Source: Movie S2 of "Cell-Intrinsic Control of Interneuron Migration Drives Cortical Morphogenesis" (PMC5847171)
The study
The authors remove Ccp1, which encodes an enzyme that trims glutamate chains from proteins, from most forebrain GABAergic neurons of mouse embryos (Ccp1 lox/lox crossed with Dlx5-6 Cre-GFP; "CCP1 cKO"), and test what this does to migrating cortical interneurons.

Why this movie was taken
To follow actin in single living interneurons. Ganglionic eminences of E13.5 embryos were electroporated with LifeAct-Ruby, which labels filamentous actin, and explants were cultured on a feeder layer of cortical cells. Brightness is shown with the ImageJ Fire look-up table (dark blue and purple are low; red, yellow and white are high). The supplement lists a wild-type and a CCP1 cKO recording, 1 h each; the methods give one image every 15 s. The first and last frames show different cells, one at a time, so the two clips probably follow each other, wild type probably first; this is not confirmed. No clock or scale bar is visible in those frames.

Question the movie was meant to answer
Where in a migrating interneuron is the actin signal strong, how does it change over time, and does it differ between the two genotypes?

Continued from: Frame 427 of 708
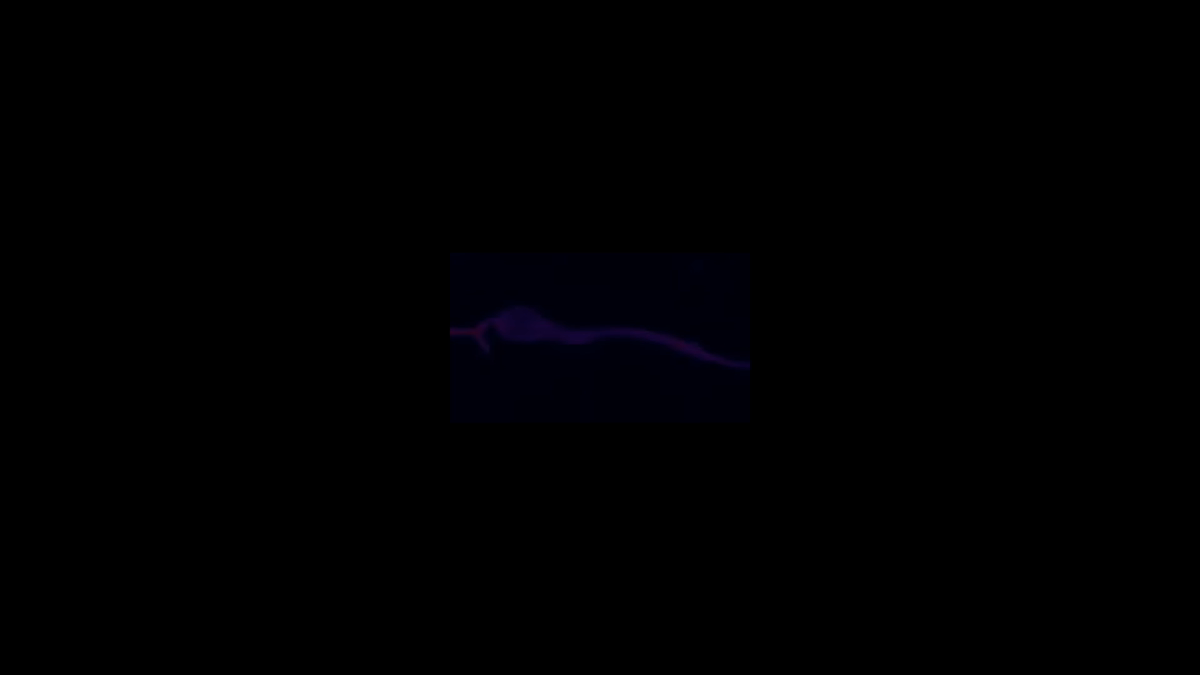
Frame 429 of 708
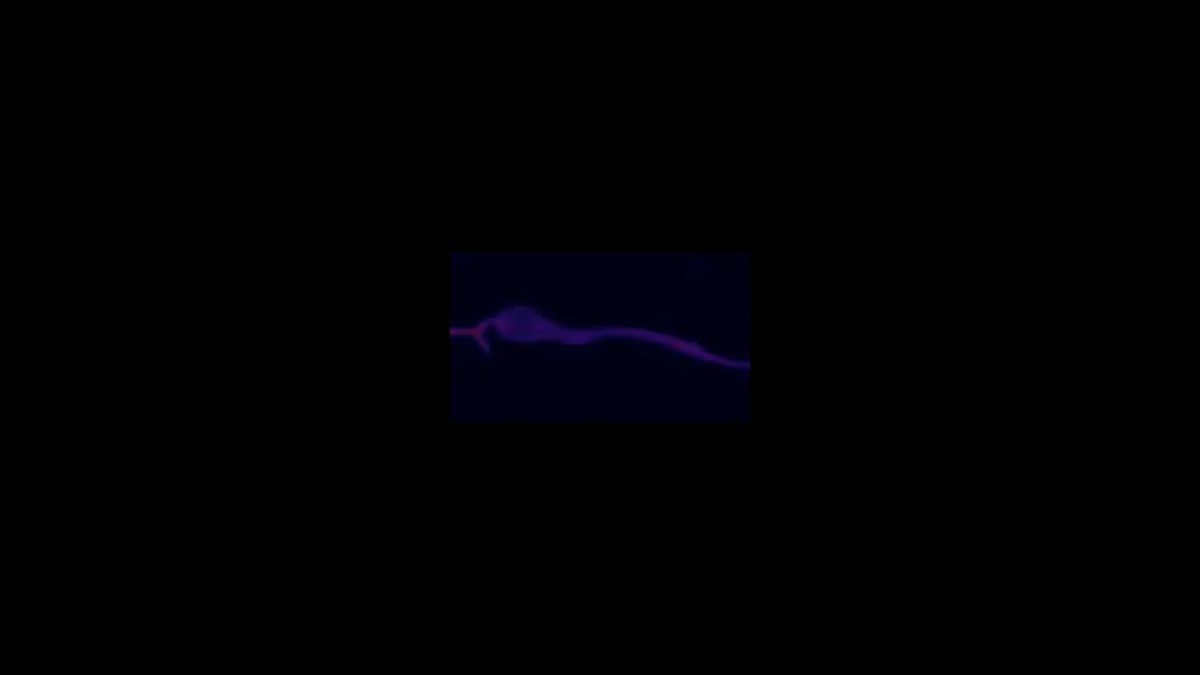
The CCP1 cKO cell has not visibly changed: its soma, the widening just ahead of it, the thick process and the forked thin process all keep their shape and position. The interval holds at most one new image, too short to say whether its nucleus is resting or impaired. LifeAct-Ruby rises throughout the cell and in the empty background together, which supports the fade-in suspected earlier and gives no evidence of actin assembly.

The relative pattern holds. F-actin remains strongest in the thin process up to its fork and in the distal stretch of the thick process. The soma is dimmer and fairly even, with a slightly stronger patch where the arm of the fork joins it. If that pole is the rear, this could be a modest local cortical enrichment, but it is no concentrated cup, and the direction of migration is still unknown.

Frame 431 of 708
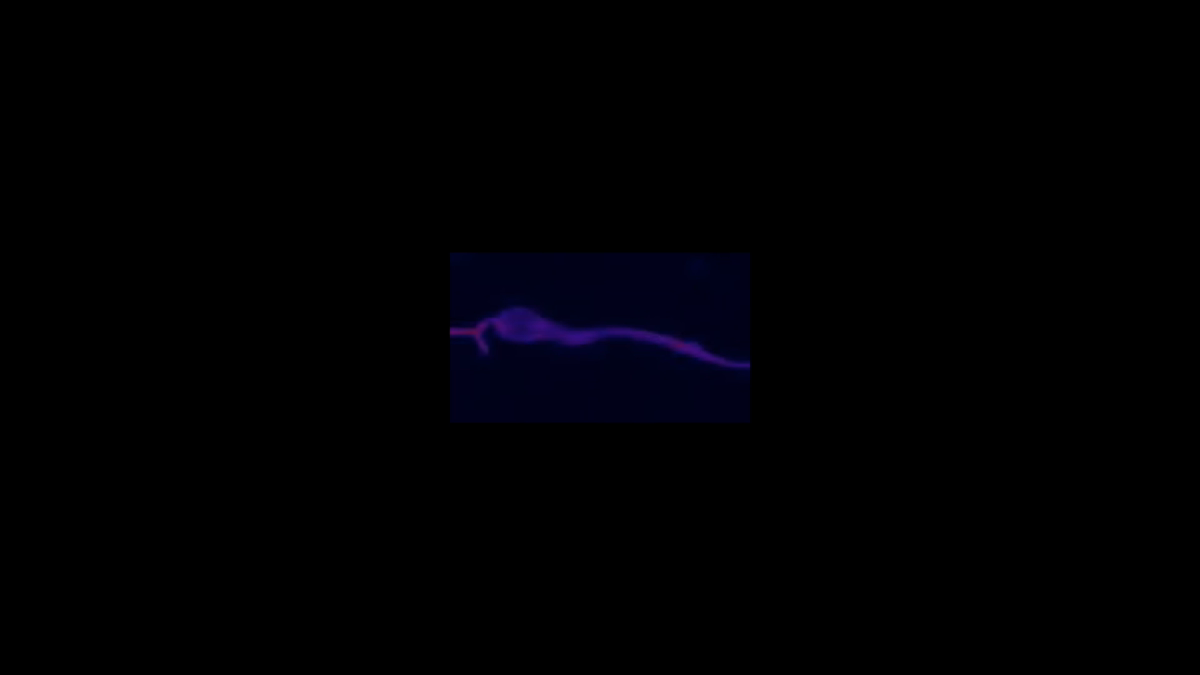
The CCP1 cKO cell is still in place, with no nuclear jump under way. Its soma, the widening ahead of it and the forked thin process all hold their positions within measurement error. The interval again holds at most one new image, so this stillness neither settles which process leads nor says how long the nucleus rests.

LifeAct-Ruby rises in cell and background together, so the fade-in still explains the gain. The relative pattern is clearer: cortical F-actin outlines a dimmer soma interior, probably the nucleus, and continues into the widening, which now looks fuller. A small bump on the thick process, beside its F-actin-rich stretch, also stands out more, perhaps a local protrusion or passing thickening. Neither pole of the soma has built a concentrated F-actin cup, which a resting cell of either genotype could also lack.

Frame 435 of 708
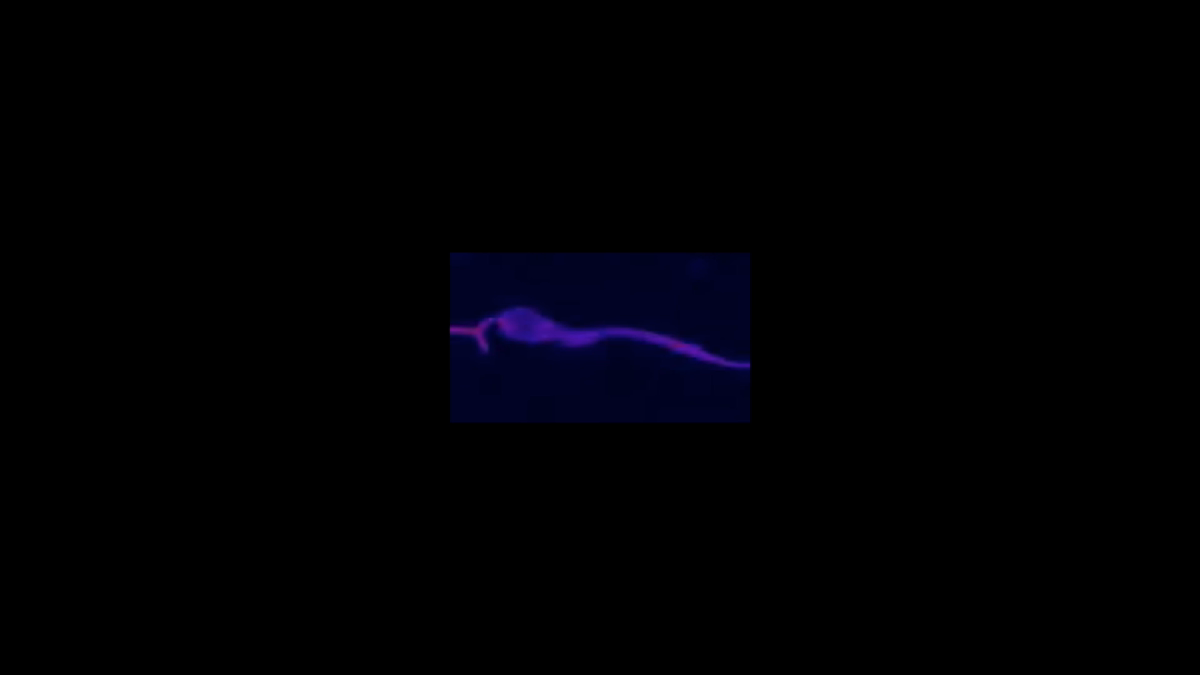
The CCP1 cKO cell may be starting to edge its soma into the thick process. The pole facing the fork draws away by about a tenth of a soma width while the fork and the widening stay nearly in place, so the connecting arm looks longer and thinner and the soma sits closer to the widening. This favours the thick process as the leading one and the widening as a swelling ahead of the nucleus. It is still no nuclear jump, and the move is small enough to reverse again.

LifeAct-Ruby rises with the background, so the fade-in continues. Relative to the rest of the soma, though, F-actin now stands out more at the pole where the thinning arm joins. If that pole is the rear, this could be early cortical enrichment, but bunching of cortex or a focus change could produce the same patch.

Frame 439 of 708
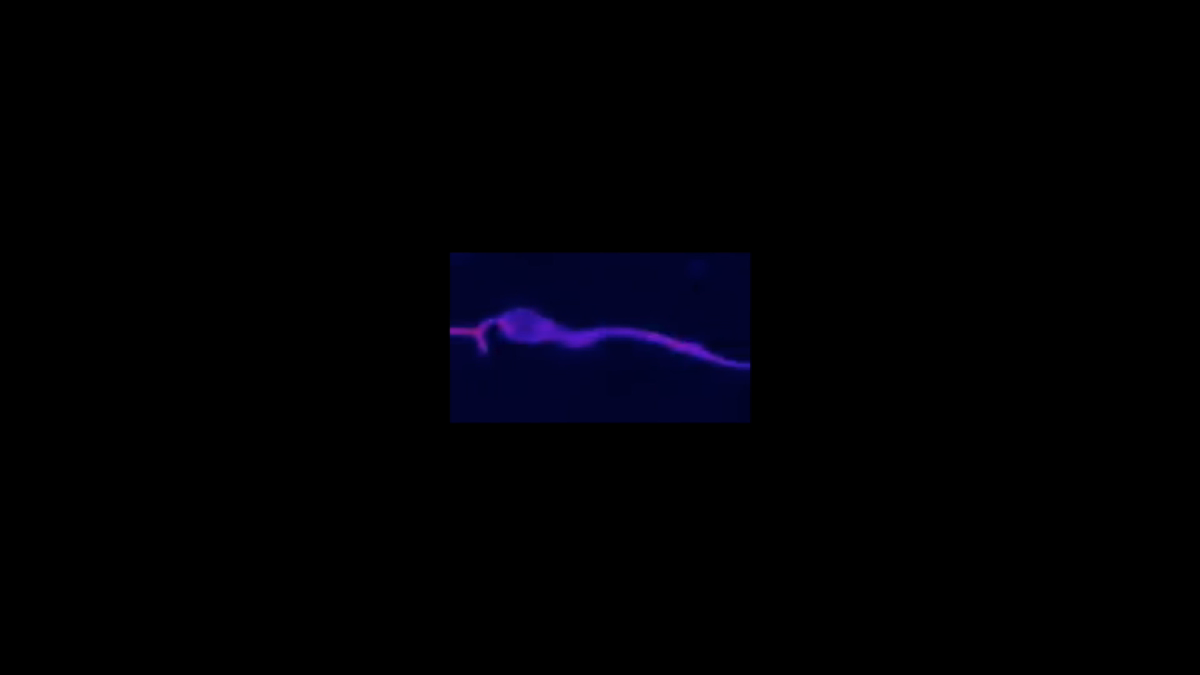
The CCP1 cKO cell pauses rather than following up its slight shift into the thick process. The soma, fork and connecting arm hold their positions within measurement error, so the move noted last time has neither grown into a nuclear jump nor clearly reversed. The widening also stays in place but looks a little more compact and better set off from the thick process. This fits a swelling ahead of a waiting nucleus, though its contents are unlabelled and a focus change could look similar.

F-actin persists as a narrow patch at the soma pole facing the fork, without growing into a cup. In the thick process, the F-actin-rich stretch now reaches farther back toward the soma. Assembly or rearward flow of actin could extend it, but the signal elsewhere still rises slightly, so the end of the fade-in may simply be revealing its weaker part.

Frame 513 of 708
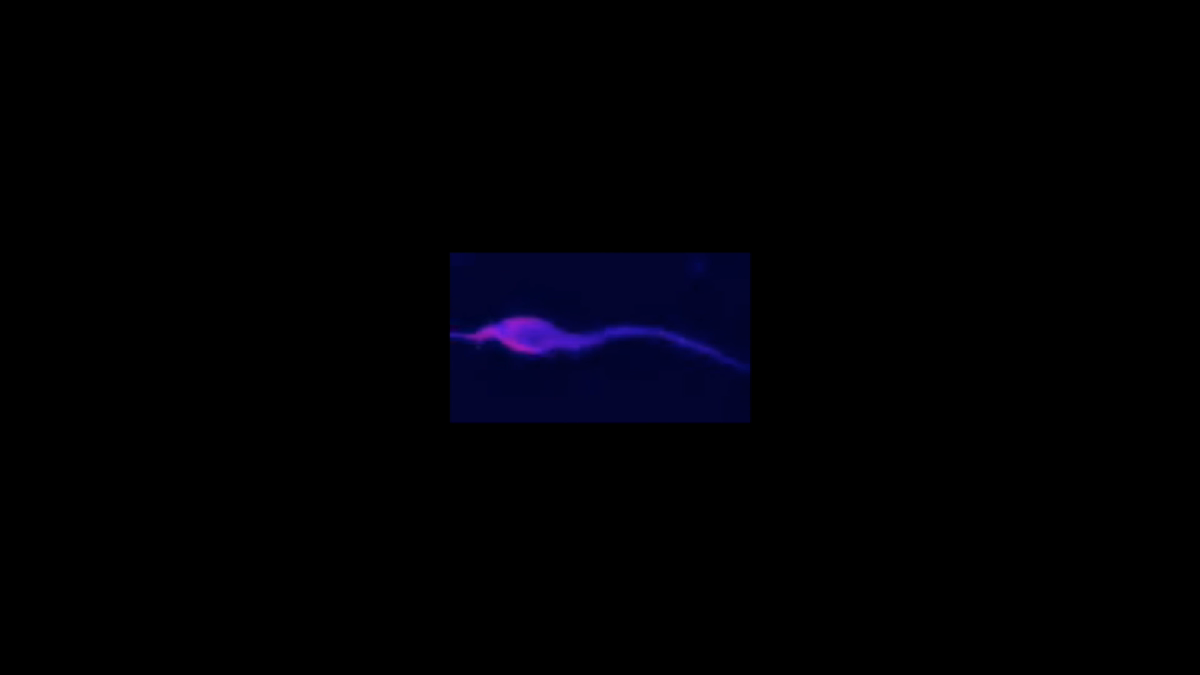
The CCP1 cKO cell reorganises its F-actin toward the soma and the pole facing the fork, but its nucleus does not jump. At first the cell keeps its shape, while the strong F-actin in the thick process shifts position and lengthens. Then, within a few images, the soma cortex brightens, both distal processes begin to dim, and the thin connecting arm fills into a broad taper. By the end, LifeAct-Ruby is strongest in this taper and along both soma flanks. Background stays steady and the cell's total signal changes little, so this is neither a fade nor a large gain of F-actin; redistribution within the cell is the simplest reading, although refocusing on the soma could contribute.

The soma becomes spindle-shaped and settles into line with its processes, with almost no net advance. The spur shrinks as the arm thickens, making a neighbouring cell a less likely source. If the thick process leads, this resembles the rear build-up in the first cell, here without matching translocation. It could be preparation or unproductive contraction; a genotype effect cannot be inferred yet.

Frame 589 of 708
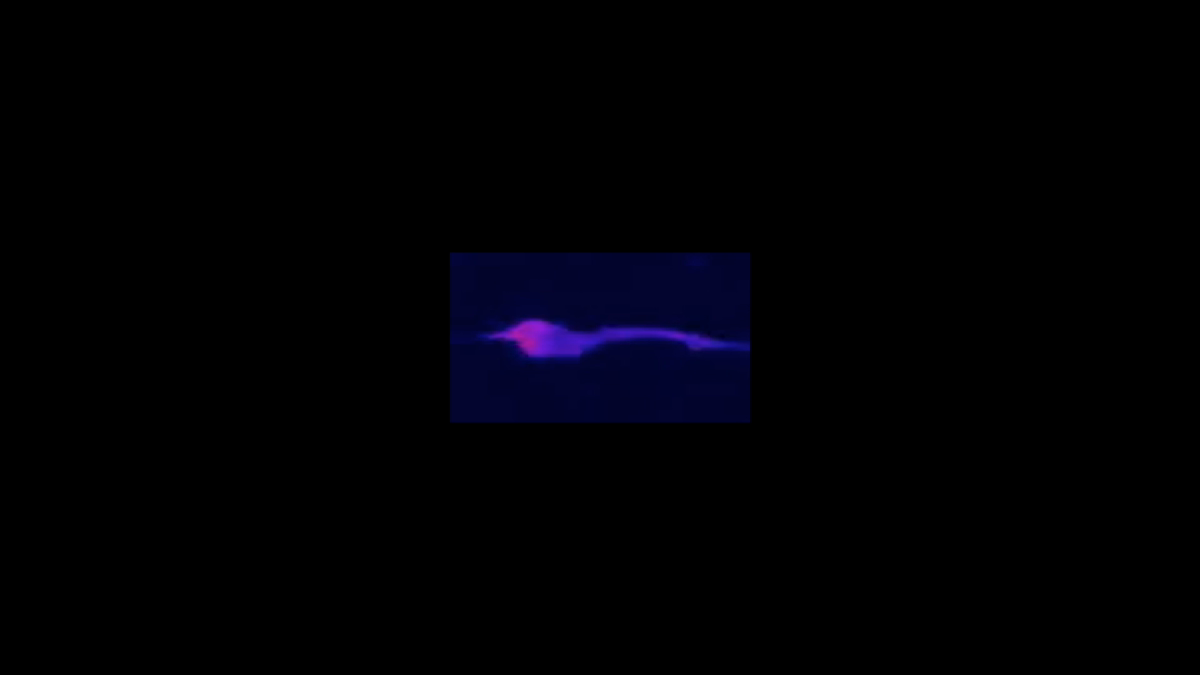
The CCP1 cKO cell now edges its soma into the thick process, which is therefore very probably the leading one. The rear taper and soma bulge creep forward gradually, by about a quarter of a soma length. The widening ahead hardly moves, and the neck behind it fills until soma and swelling form one broad body. This is what a nucleus entering the swelling would produce, although it is unlabelled, and the advance remains smaller than the first cell's jump.

LifeAct-Ruby fades from the trailing process and spur, while the even cortical outline gives way to a strong rear half and a dimmer front. The rear build-up noted last time thus looks more like preparation than unproductive contraction. Actomyosin could be pushing here, but a front pull or crowding of rear cortex could give the same pattern.

Farther ahead, the leading process straightens, as if under tension, and develops a small kinked bulge, perhaps an adhesion or nascent branch. One slow cell cannot establish a genotype effect.

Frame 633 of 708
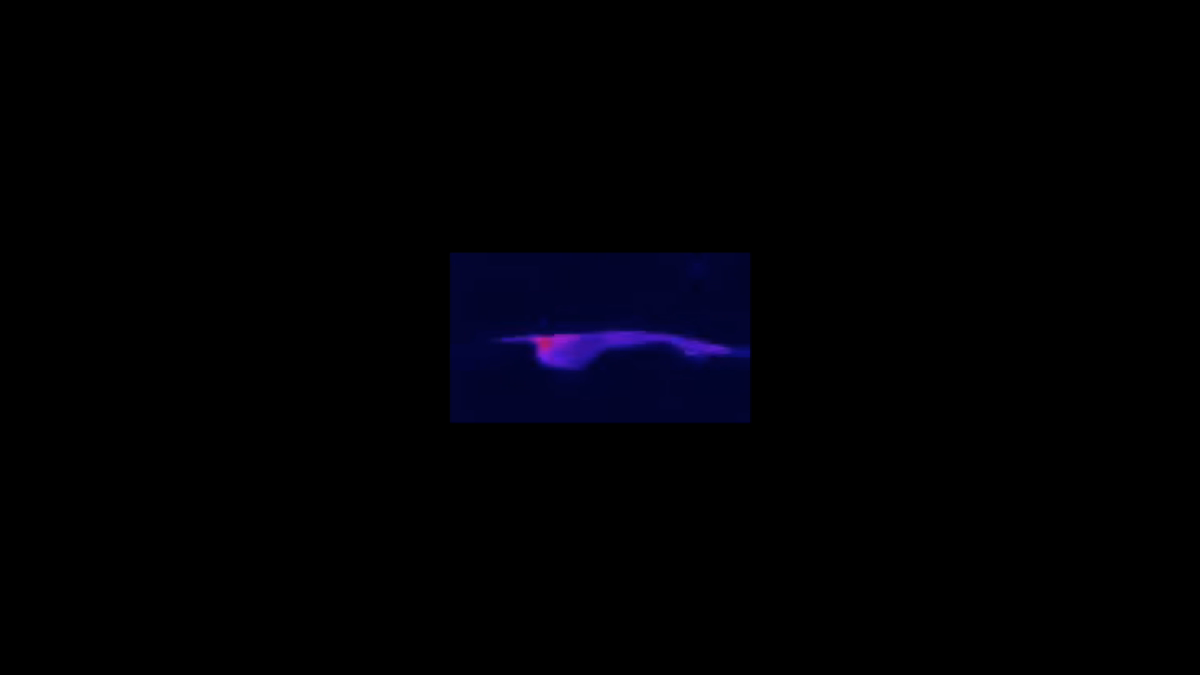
The CCP1 cKO cell carries its whole cell body forward, by about a third of its length, in a slow glide. Rear and front advance by nearly the same distance, so the body translocates and does not merely compact. The glide speeds up midway, but even its fastest steps stay near a tenth of a soma width per image, below the first cell's burst. The soma also loses its bulge on one flank and swells on the other, hanging beside the axis of its processes. Its nucleus, still unlabelled, has probably moved forward with the body and shifted sideways. The near part of the leading process thickens, probably as cytoplasm is displaced forward.

F-actin gathers from the broad rear half into a small, strong focus where the trailing process joins, against a steady background. Actomyosin contraction concentrated there could push the soma forward and off-axis, though cortex crowding in a narrowing rear could also brighten it.

The kinked bulge ahead sharpens into a short side protrusion that keeps its place, then flattens against the process. That suggests a short-lived, anchored protrusion more than a growing branch.

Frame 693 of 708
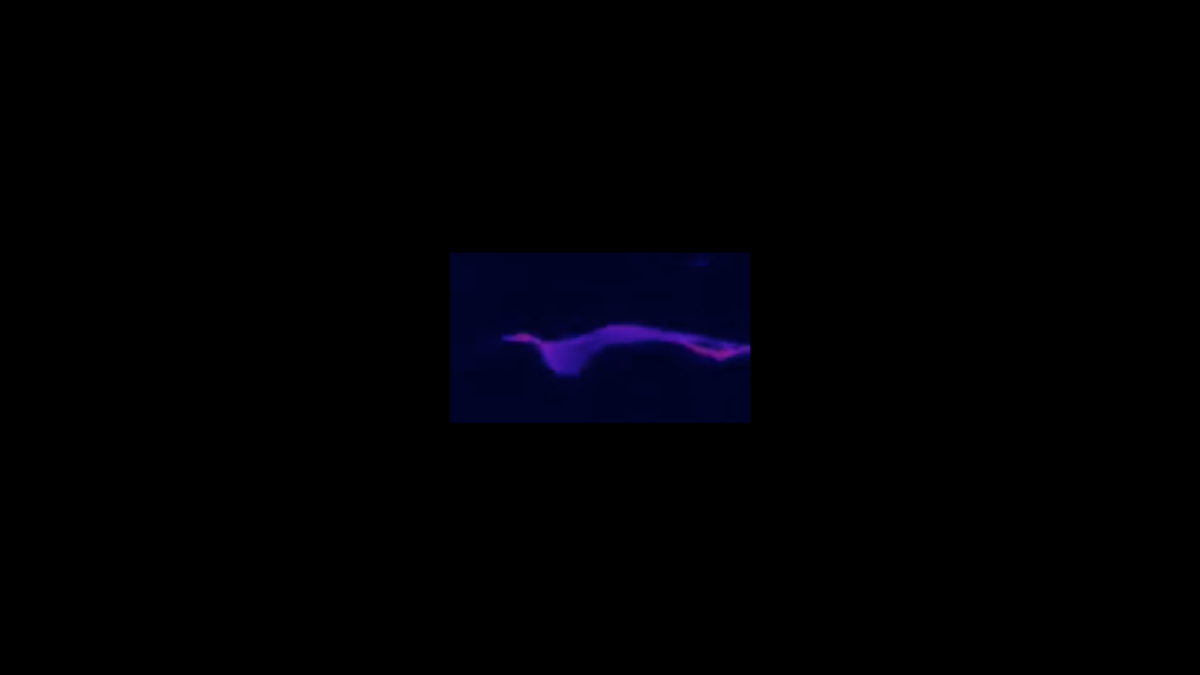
The CCP1 cKO cell stops its slow glide and then loses its rear F-actin focus. The soma's rear edge advances by about a tenth of the body's length and halts, while the focus persists well beyond the halt. Then, within a few images, LifeAct-Ruby falls at the soma's rear and strengthens in the trailing process and distal leading process. This is complete before the background begins to fade, so the fade-out cannot explain it. The contractile cortex may have relaxed, with F-actin disassembling there or flowing outward, but refocusing from soma to processes could contribute. The soma narrows into an off-axis lobe, which probably still holds the unlabelled nucleus, short of the thick process ahead.

Ahead, the side protrusion keeps its base and extends forward as a thin, F-actin-rich arm, then bows away from the main process, leaving a gap between them. Contrary to the last note, it now looks like a growing branch, although a splitting process is also possible. The cell may be returning to exploration after a slow step, but one cell cannot show that CCP1 loss causes this.

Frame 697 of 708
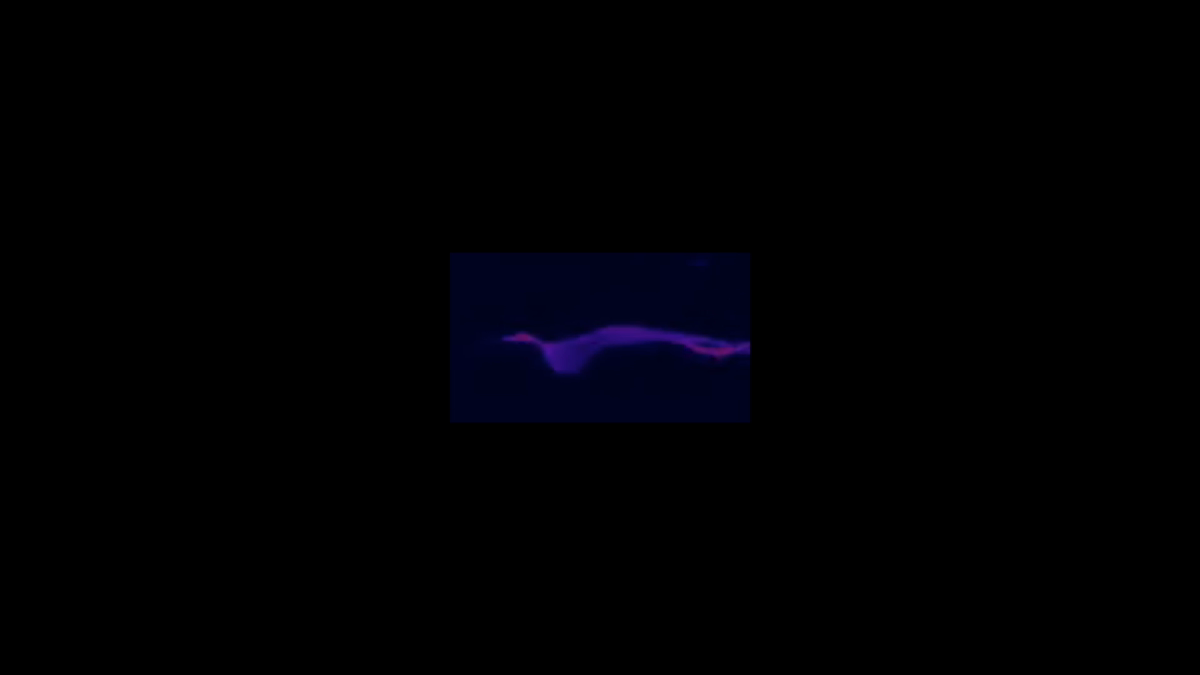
The CCP1 cKO cell ends its clip at rest: the off-axis soma lobe, the trailing process and the thick near part of the leading process all hold their place, so no late nuclear jump follows the loss of the rear F-actin focus. The interval is too short to tell how long this pause would last.

LifeAct-Ruby now dims in soma, processes and background together, which is almost certainly the clip fading out and not actin disassembly. In relative terms, F-actin is still strongest in the trailing process and in the bowed arm ahead, with a dimmer soma, so the redistribution away from the soma outlasts the moment it appeared. The arm keeps its gap from the main process and may flatten slightly, a change too small to separate from softening of the image. Whether it is a branch or a splitting process therefore stays open.

